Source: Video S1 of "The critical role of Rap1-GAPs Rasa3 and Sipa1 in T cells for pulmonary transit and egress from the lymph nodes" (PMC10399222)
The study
The authors delete two proteins that switch off the small GTPase Rap1, Rasa3 and Sipa1, in mouse T cells (double knockout, DKO: Cd4-cre Rasa3 fl/fl, Sipa1-/-). Rap1 activates integrins such as LFA1. They test what the loss does to T-cell adhesion, migration and recirculation through blood, lungs and lymph nodes.

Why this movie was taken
To compare the movement of wild-type (WT) and DKO T cells within lymph node tissue. Dye-labelled cells were transferred into recipient mice; the lymph node tissue was then imaged outside the body by 2-photon microscopy (the methods describe warmed, perfused explants; the caption says slices). Green: WT T cells. Red: DKO T cells. Blue: autofluorescence. Lines are cell tracks, drawn in green and magenta, probably for WT and DKO respectively, though the caption does not say. Single panel with a grid, one box 25 µm. About 15 s per frame; the printed clock runs from 0 to 14 min 57 s.

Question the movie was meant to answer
How do WT and DKO T cells move within the lymph node, and do their speed or paths differ?

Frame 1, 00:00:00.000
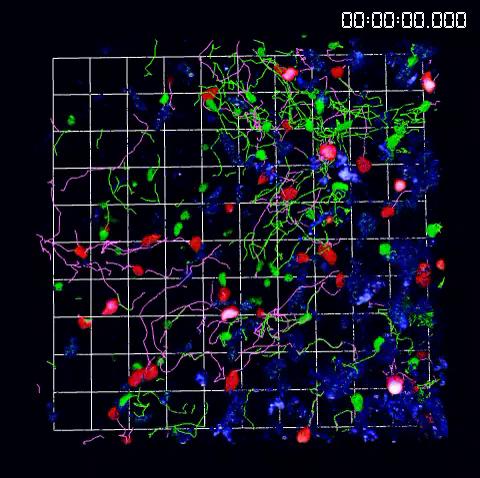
The system is the T-cell traffic inside a lymph node, where WT and DKO cells share the same tissue and so meet the same chemokines and stroma. In lymph nodes generally, naive T cells crawl amoeboid-style along the fibroblastic reticular network at 10 µm/min or more, turning often to scan dendritic cells. Several cues share the drive: losing CCR7 or its ligands slows them by about 20-35%, and blocking LFA1 by about 30-40% in node slices, although other work found integrins dispensable (PMC4865483). Weak, brief adhesion can give traction, but strong adhesion stops crawling. Without Rasa3 and Sipa1, Rap1 should stay GTP-bound more readily and keep LFA1 active; the experiment asks whether that extra adhesion slows crawling, changes its paths or leaves it intact.

At time zero, both genotypes are scattered through a field about 250 µm wide. Both include elongated cells, suggesting polarized crawling, and rounder ones. A few DKO cells are round and intensely bright in more than one channel; they could be heavily labelled, unhealthy or not T cells at all. The autofluorescence probably comes from macrophages and stroma.

The tracks are already drawn, so they apparently preview later movement. If magenta marks DKO, some DKO paths run for 70 µm or more, while presumed WT paths form a dense, winding cluster elsewhere. Location could therefore confound genotype, and one still frame cannot give speed.

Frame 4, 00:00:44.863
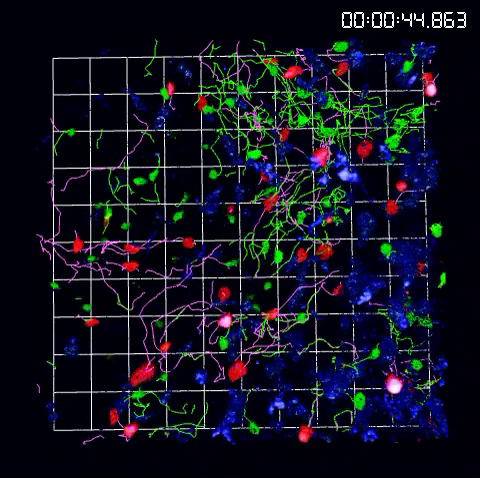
Both genotypes are actively crawling, so losing Rasa3 and Sipa1 has not glued DKO T cells in place. One elongated DKO cell advances steadily along a magenta path, covering about 13 µm in 45 s (roughly 18 µm/min), and another, deep in the WT-rich region, stretches and travels about as far. A WT cell goes a similar distance while turning from one heading to another. Other DKO cells move only 5-6 µm, or stay rounded and nearly still, so the spread within a genotype is wide. Actin-driven flow probably powers this crawling, with integrin bonds released fast enough to allow it even if Rap1 is overactive.

Cells also move in depth: one bright DKO cell fades out within about 30 s while another appears elsewhere, probably leaving and entering the imaged volume, so these flat distances are minimum estimates. DKO cells following magenta paths support that colour assignment. Another intensely bright cell barely moves, so these cells are not one uniform group.

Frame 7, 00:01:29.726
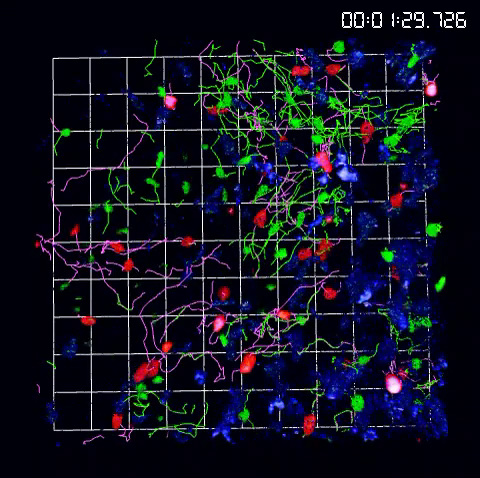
DKO T cells crawl in fits and starts, so Rap1-dependent adhesion must still be let go locally in each cycle, even without Rasa3 and Sipa1. The DKO cell in the WT-rich region stretches along its magenta path, then rounds up after about 12 µm in 45 s (roughly 16 µm/min). That fits front extension followed by rear retraction, probably driven by actin and myosin. Another DKO cell moves little for 15 s, then lengthens and covers about 10 µm. Two WT cells advance about 11 and 15 µm, so the faster cells of both genotypes overlap in speed.

A DKO and a WT cell slide past each other and diverge, with no sign of lasting attachment. Elsewhere, though, two DKO cells have stayed in contact since the opening frame, about 90 s, so some contacts outlast a passing touch. Lasting LFA1-ICAM1 binding and two cells idling on the same stroma would look alike.

One DKO cell moves about 9 µm while turning intensely bright, so such brightness does not by itself mean an immobile or dying cell; a depth change could contribute. Others barely move.

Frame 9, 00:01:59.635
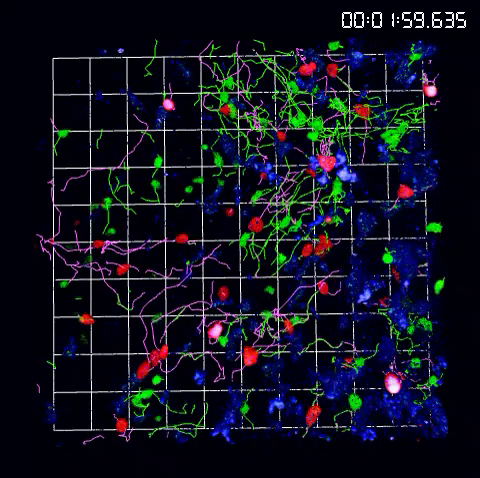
DKO cells in this field are not uniformly slowed, and some accelerate. One crawls about 13 µm along a magenta path in 30 s (roughly 25 µm/min), and another covers a similar distance while passing from a stretched to a broader shape. A third closes on a rounded, once intensely bright DKO cell that has been shrinking in place, until the two share one outline. The rounded cell probably sinks out of the imaged depth or is covered by the arriving one; a true contact is also possible. The fastest WT cells I can follow move around 10 µm. That is too few cells to rank the genotypes.

The touching DKO pair is now a chain of three. The third cell stretched back toward them, while one of the pair edged toward it. A shared stromal strand could explain this, as could LFA1-ICAM1 binding between cells, so whether they separate matters.

One DKO cell beside autofluorescent cells changes shape but stays put, perhaps held by a contact or confined. Protrusion there is not becoming travel.

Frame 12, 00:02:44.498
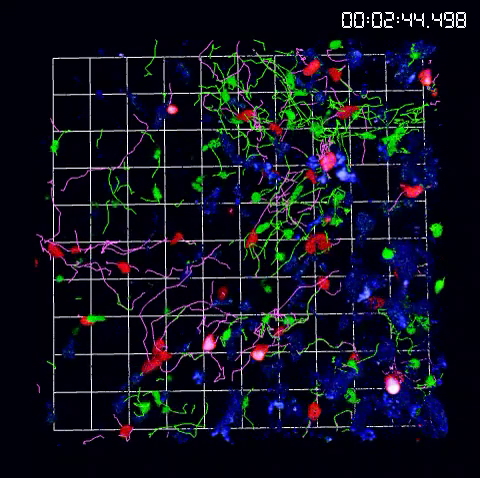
DKO and WT T cells keep crawling at similar top speeds, and contact between them does not trap either one. A WT cell overlaps a DKO cell, then emerges on its other side, covering about 14 µm (roughly 19 µm/min), while the DKO cell shifts about 10 µm the opposite way. They either let go quickly or passed at different depths. In the WT-rich region, a stretching DKO cell advances about 12 µm with a WT cell alongside it throughout, so cells of the two genotypes can stay together and still travel. A DKO cell on a magenta path covers about 16 µm. This strengthens the earlier impression that fast cells of the two genotypes overlap.

The three DKO cells have not separated; they have drawn into a compact group, and another DKO pair now looks joined. Sustained LFA1-ICAM1 binding is possible, but a WT mass, probably several cells, also persists, so grouping is not clearly a DKO trait. Flattened depth could exaggerate both.

The DKO cell beside autofluorescent cells still stays put, as does a rounded DKO cell elsewhere.

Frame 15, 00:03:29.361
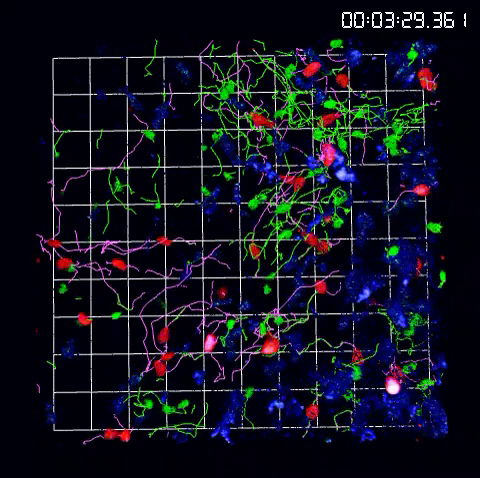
DKO T cells are now leaving contacts as well as making them, so high integrin activity, if present, does not lock them together for good. The three-cell DKO group is coming apart: one cell is about 14 µm from its neighbours, while the other two stay close. The trio held for little more than a minute, but the cell that leaves is probably one of the original pair, which had touched since the opening frame. That contact therefore lasted about three minutes before it was released. This fits adhesion that can be undone, or cells lingering on a shared route; it is too long for a mere passing collision. The other DKO pair has lengthened but still touches, and two DKO pairs in or near the WT-rich region have just converged.

A WT cell touching a DKO cell departs, covering about 14 µm (roughly 19 µm/min), while its partner barely moves. Another WT cell covers about 17 µm; DKO cells converging or following magenta paths advance around 10 µm. This sample hints at faster WT cells, but earlier DKO cells matched them.

A bright, rounded DKO cell fades in place, probably leaving the imaged depth. The DKO cell beside autofluorescent cells still elongates without travelling.

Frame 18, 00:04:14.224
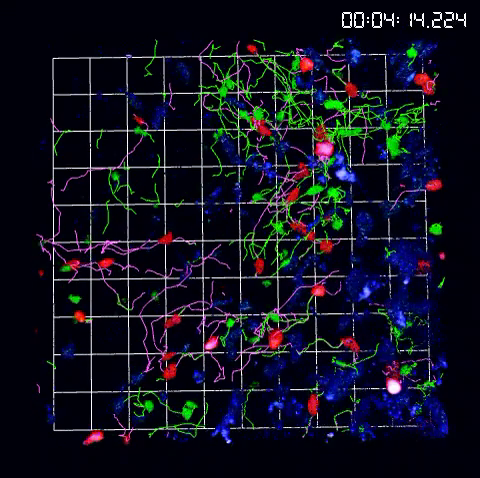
DKO T cells are releasing one another again, so overactive Rap1, if present, still allows contacts to turn over. The DKO pair that had just converged in the WT-rich region drifts about 17 µm apart, and a linked DKO pair at the node's thinly populated margin also splits: one partner crawls about 11 µm along a magenta path while the other dims, probably leaving in depth. In the former trio, one cell moves another 11 µm away, but the other two still touch. Meanwhile WT cells meet in at least two places. Two roam into one mass, and two others crawl end to end and briefly share one long outline, so encounters form in both genotypes, as expected if they share routes.

The fastest WT cell I can follow covers about 18 µm at a steady pace (roughly 24 µm/min); several DKO cells manage 9-12 µm. This again hints at a WT edge among the fastest cells, yet typical cells of both genotypes move only 4-5 µm.

The DKO cell beside autofluorescent cells retracts and rounds up, still near its spot, so its protrusion never became travel. A second DKO cell has moved up against it.

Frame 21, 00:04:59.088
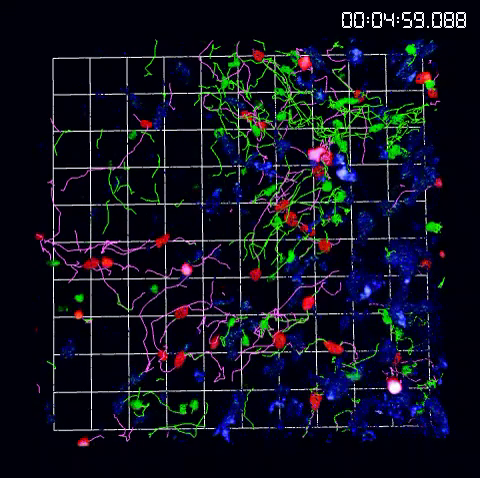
DKO T cells keep exchanging partners, so whatever Rap1 activity they have still permits adhesion to turn over within tens of seconds. At the edge of the WT-rich region, one stretched DKO cell draws away from its neighbour, rounds up, and after about 10 µm (roughly 13 µm/min) comes up against another DKO cell that has edged toward it. Elsewhere a touching DKO pair opens a gap, while another DKO cell advances about 12 µm until it reaches a fellow DKO cell. A WT mass also resolves into two bodies. Two WT cells cover about 13-14 µm, only slightly more than the fastest DKO cells, and the typical cell of either genotype moves just 3-4 µm, so the hinted WT edge is not reinforced.

One DKO cell brightens from almost nothing into a rounded body, probably rising into the imaged depth.

Two DKO cells each travel about 10-11 µm closely along green paths, so a few of those lines trace DKO cells and track colour is a less secure guide to genotype than I suggested; shared routes or misassigned tracks could explain this.

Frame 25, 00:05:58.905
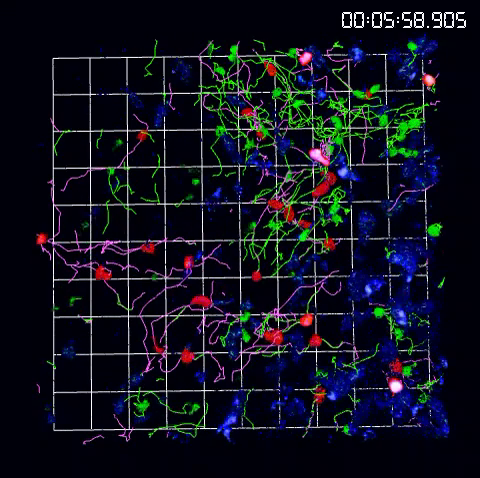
Contact can slow T cells of either genotype, so slowing on meeting another cell is not a DKO signature in itself. One WT cell crawls about 17 µm along a steady heading, then nearly stops as it reaches a DKO cell. Transient adhesion, scanning or a blocked route would all look like this.

Several DKO cells still move freely: one stretches along a magenta path for about 15 µm in the minute, slowing toward the end, and another covers about 13 µm, rounding up as it goes. Two DKO cells beside an intensely bright one appear to leave it together, shifting 11-14 µm. Following each other along a shared strand could explain this as well as LFA1-ICAM1 binding could.

Contacts vary in duration. Two DKO cells in the WT-rich region touch throughout and barely travel, while the pair that had opened a gap merges into one body, through overlap or loss in depth.

Another intensely bright DKO cell dims to ordinary intensity, more evidence that such brightness does not mark a fixed cell type.

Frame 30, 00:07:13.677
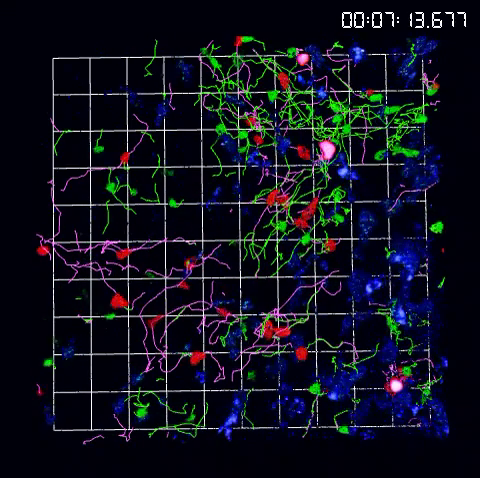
DKO T cells keep their migratory engine running for over a minute, so sustained crawling, not just brief bursts, survives loss of Rasa3 and Sipa1. One broad-bodied DKO cell advances steadily for about 22 µm in 75 s (roughly 17 µm/min), while two others on magenta paths cover 17-19 µm; one of these starts fast and then slows. Another DKO cell narrows to a thread, then regains a broad body about 19 µm farther on, probably squeezing through a tight space, though depth could hide part of it.

The two DKO cells that seemed to leave the intensely bright cell together now part: one moves up against another DKO cell, while the other passes back beside the bright cell, leaving them about 36 µm apart. That weakens adhesive following as the explanation. A different DKO pair in the WT-rich region stays in contact, so contact duration still varies.

Some WT cells stay nearly in place while one moves about 11 µm, so limited displacement is not DKO-specific.

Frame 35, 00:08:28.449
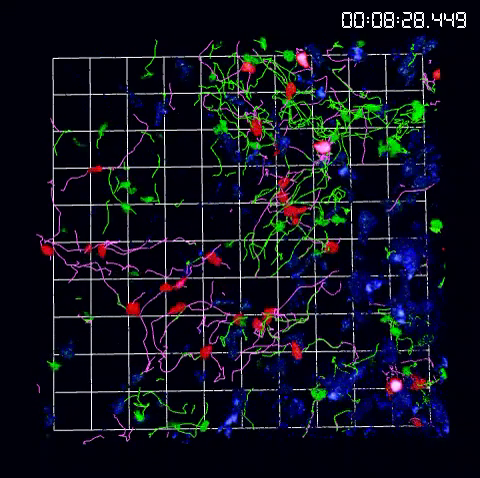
T cells of both genotypes are gathering at shared spots, so local grouping cannot be credited to overactive Rap1 in DKO cells. Deep in the WT-rich region, an elongated WT cell shortens toward a neighbour until the two form one mass, and a second WT pair closes up nearby. Common stroma or chemokine cues, LFA1-ICAM1 contact or overlap in depth could each produce this.

DKO contacts still vary. Two DKO cells in that region merge into one outline, while a long-touching pair stays together, yet one member swings across the other, so contact does not freeze the cells. Another DKO cell moves about 12 µm away from the large bright cell, then fades beside autofluorescence.

Outside the cluster, DKO cells keep crawling: one follows a magenta path for about 21 µm in 75 s (roughly 17 µm/min), and two others leave in opposite directions, widening their gap from about 16 to 37 µm. Near the node's autofluorescent side, two DKO cells come into view, probably from another depth.

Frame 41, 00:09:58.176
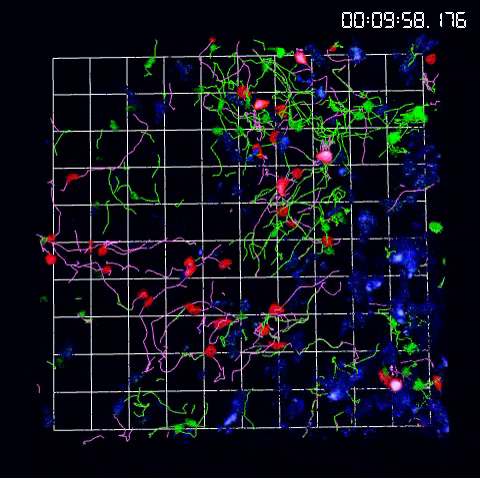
DKO contacts are breaking up in the WT-rich region, so these cells still release one another when they gather, even if loss of Rasa3 and Sipa1 keeps Rap1 overactive. One DKO outline lengthens and resolves within about 45 s into two bodies, which move apart until they are roughly 33 µm from each other. A second cell could have been hidden at another depth. Nearby, the DKO pile that had merged spreads into a loose chain of about four cells along a similar axis, which favours a shared stromal strand over lasting LFA1-ICAM1 binding.

WT contacts turn over similarly: one WT mass opens, and a cell seems to leave it quickly, covering roughly 20 µm in 45 s if I have matched it correctly, while a second WT mass persists.

Elsewhere, a DKO cell on a magenta path covers about 17 µm in 90 s (11 µm/min), nearly pausing midway. Several DKO cells brighten, and one of them dims again, further evidence that brightness is not a fixed cell identity.

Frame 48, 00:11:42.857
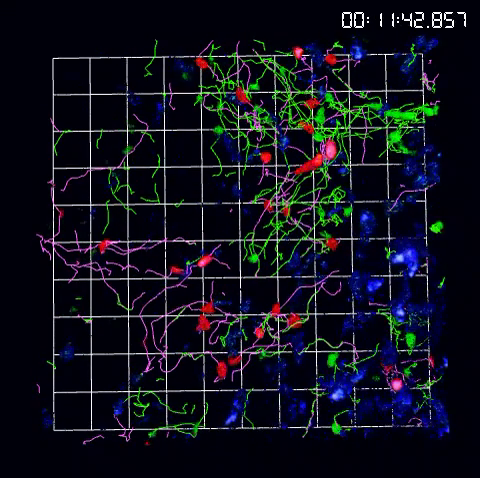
DKO T cells are gathering and letting go at the same time, so any excess Rap1 activity still leaves adhesion reversible. Two DKO cells crawl in single file toward the large, intensely bright DKO cell. The first covers about 15 µm in a minute and slows on contact; the second stretches up behind it until all three form a chain. Shared stroma, a chemokine cue or LFA1-ICAM1 contact could explain this, and only their later separation would tell.

Elsewhere in the WT-rich region, two DKO cells converge, form one outline for under a minute, then pull about 17 µm apart. A WT mass also spreads into elongated cells strung along one line, so single-file arrangement is not specific to DKO and favours a shared route.

Another DKO pair meets outside that region and ends about 20 µm apart; one cell brightens as they overlap. A bright DKO cell shrinks from view within about 45 s, probably leaving in depth.

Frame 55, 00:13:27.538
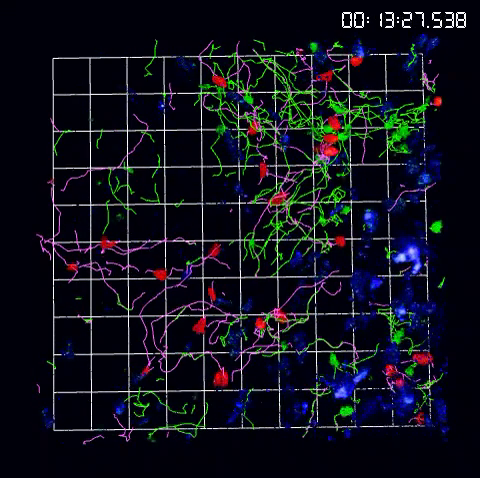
T cells of both genotypes now share one crowd in the WT-rich region, so gathering there does not require Rasa3/Sipa1 loss. The three-cell DKO chain compacts, another DKO cell joins it, and WT cells press alongside. The mass then resolves into a row of distinct but still neighbouring DKO bodies, about 10 µm between centres. That loosening is not full separation, so shared stroma or chemokine and LFA1-ICAM1 contact all remain possible. The large, intensely bright cell is no longer recognisable, either dimmed or moved in depth.

Around them, DKO cells keep crawling. One covers about 20 µm in 75 s (roughly 16 µm/min), then pauses; another narrows, dims and re-forms about 23 µm away within the interval, perhaps squeezing through or dipping in depth.

Contacts go both ways: one DKO pair widens its gap from about 20 to 40 µm, another separates slowly, and two others merge into single outlines. The long WT mass also loosens, matching DKO turnover.

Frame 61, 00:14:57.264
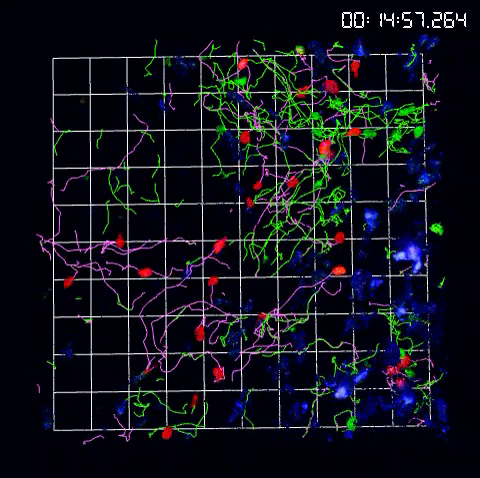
The DKO row in the WT-rich region now disperses, settling the question I left open: these cells were not durably glued together, and adhesion remains reversible even if Rap1 is overactive. One DKO cell crawls steadily away for about 24 µm in 90 s (roughly 16 µm/min). Another stretches, stays linked for about a minute, then detaches to end about 22 µm from the bright cell left behind, now beside a WT cell. That fits front-led pulling with delayed rear release. A WT cell leaves the same crowd more slowly, and a nearby WT mass opens into separate bodies.

Another single DKO outline resolves into two cells about 32 µm apart, and a second DKO cell emerges from beside one near the lower margin. Among autofluorescent cells, though, two DKO cells barely move and a third seems to join them, so local retention persists.

Across the movie, DKO crawling and contact turnover look broadly WT-like. Small slowing cannot be excluded without full track statistics, given uneven positions and lost depth.

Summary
T cells of both genotypes patrolled the lymph node by amoeboid crawling: they stretched, advanced, rounded up and paused. In other work, actin flow drives this movement, CCR7 ligands account for part of it, and LFA1 adds speed and straightness in node slices though it seemed dispensable elsewhere (PMC4865483). From the first minute, the faster cells of both genotypes moved at roughly 15-20 µm/min, but typical net progress was only about 5 µm/min in each. By 7:14, DKO cells had sustained about 17 µm/min for over a minute. Contacts formed and dissolved throughout: a DKO trio compacted at 2:44 and was coming apart by 3:29, although two of its cells had touched since 0:00; WT masses opened and closed; a mixed crowd at 13:28 was dispersing by 14:57. Some DKO cells lingered among autofluorescent cells. Excess Rap1 activity, expected after Rasa3 and Sipa1 loss but not measured here, evidently still allowed cells to release their adhesions, sometimes after minutes. Cells entering and leaving the imaged depth make these flat distances minimum estimates.

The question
The movie answers this partly. DKO T cells crawl, turn, pass WT cells and leave contacts (0:45, 2:44, 4:14, 7:14, 14:57). Rough tracing of 66 DKO and 83 WT cell paths gives similar speeds (medians about 7 and 8 µm/min) and similar progress over 45 s. It therefore argues against a gross motility defect or lasting adhesion, but cannot exclude a modest difference. DKO paths look somewhat straighter, even within the WT-rich region where both were traced. More active LFA1 could do that, but tracing errors among crowded WT cells would bend their paths too. The drawn lines mostly match genotype: travelling WT cells follow green lines and most DKO cells follow magenta ones. At least two green stretches trace DKO cells (from about 4:30), so single lines are not proof. Firm speed and straightness values need depth-resolved tracks from several nodes.

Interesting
1. Visible cells thin out between 0:00 and 14:57 in both genotypes, roughly by half, and so does the autofluorescence. Bleaching or loss of focus explains a shared fall best. Away from the autofluorescent side, WT cells vanish almost completely while a few DKO cells remain; preferential WT departure is possible but speculative. I am sure of the shared loss, not of any WT excess. Swapping dyes and tracking deeper volumes would test it.

2. DKO cells occupy the same long corridors at different times (0:00, 4:59, 9:58, 14:57), where WT cells are nearly absent from the start. A shared reticular fibre or vessel edge could guide them, though some cells simply linger there. I am fairly sure of the use, but no stroma is labelled. Imaging in fibroblast- and vessel-reporter recipients, with both genotypes in the same corridors, would test it.

3. Two bright, multichannel bodies stay near autofluorescent cells from 0:00 to 9:58. One is round, almost motionless and fades steadily; the other keeps changing shape and brightness within about 15 µm and may be several cells in turn. They could be T cells held by macrophages, dying cells or phagocytes carrying dye. I am confident of the round one's persistence, but unsure of either identity. A macrophage label, death reporter and genetically encoded T-cell marker would distinguish these.

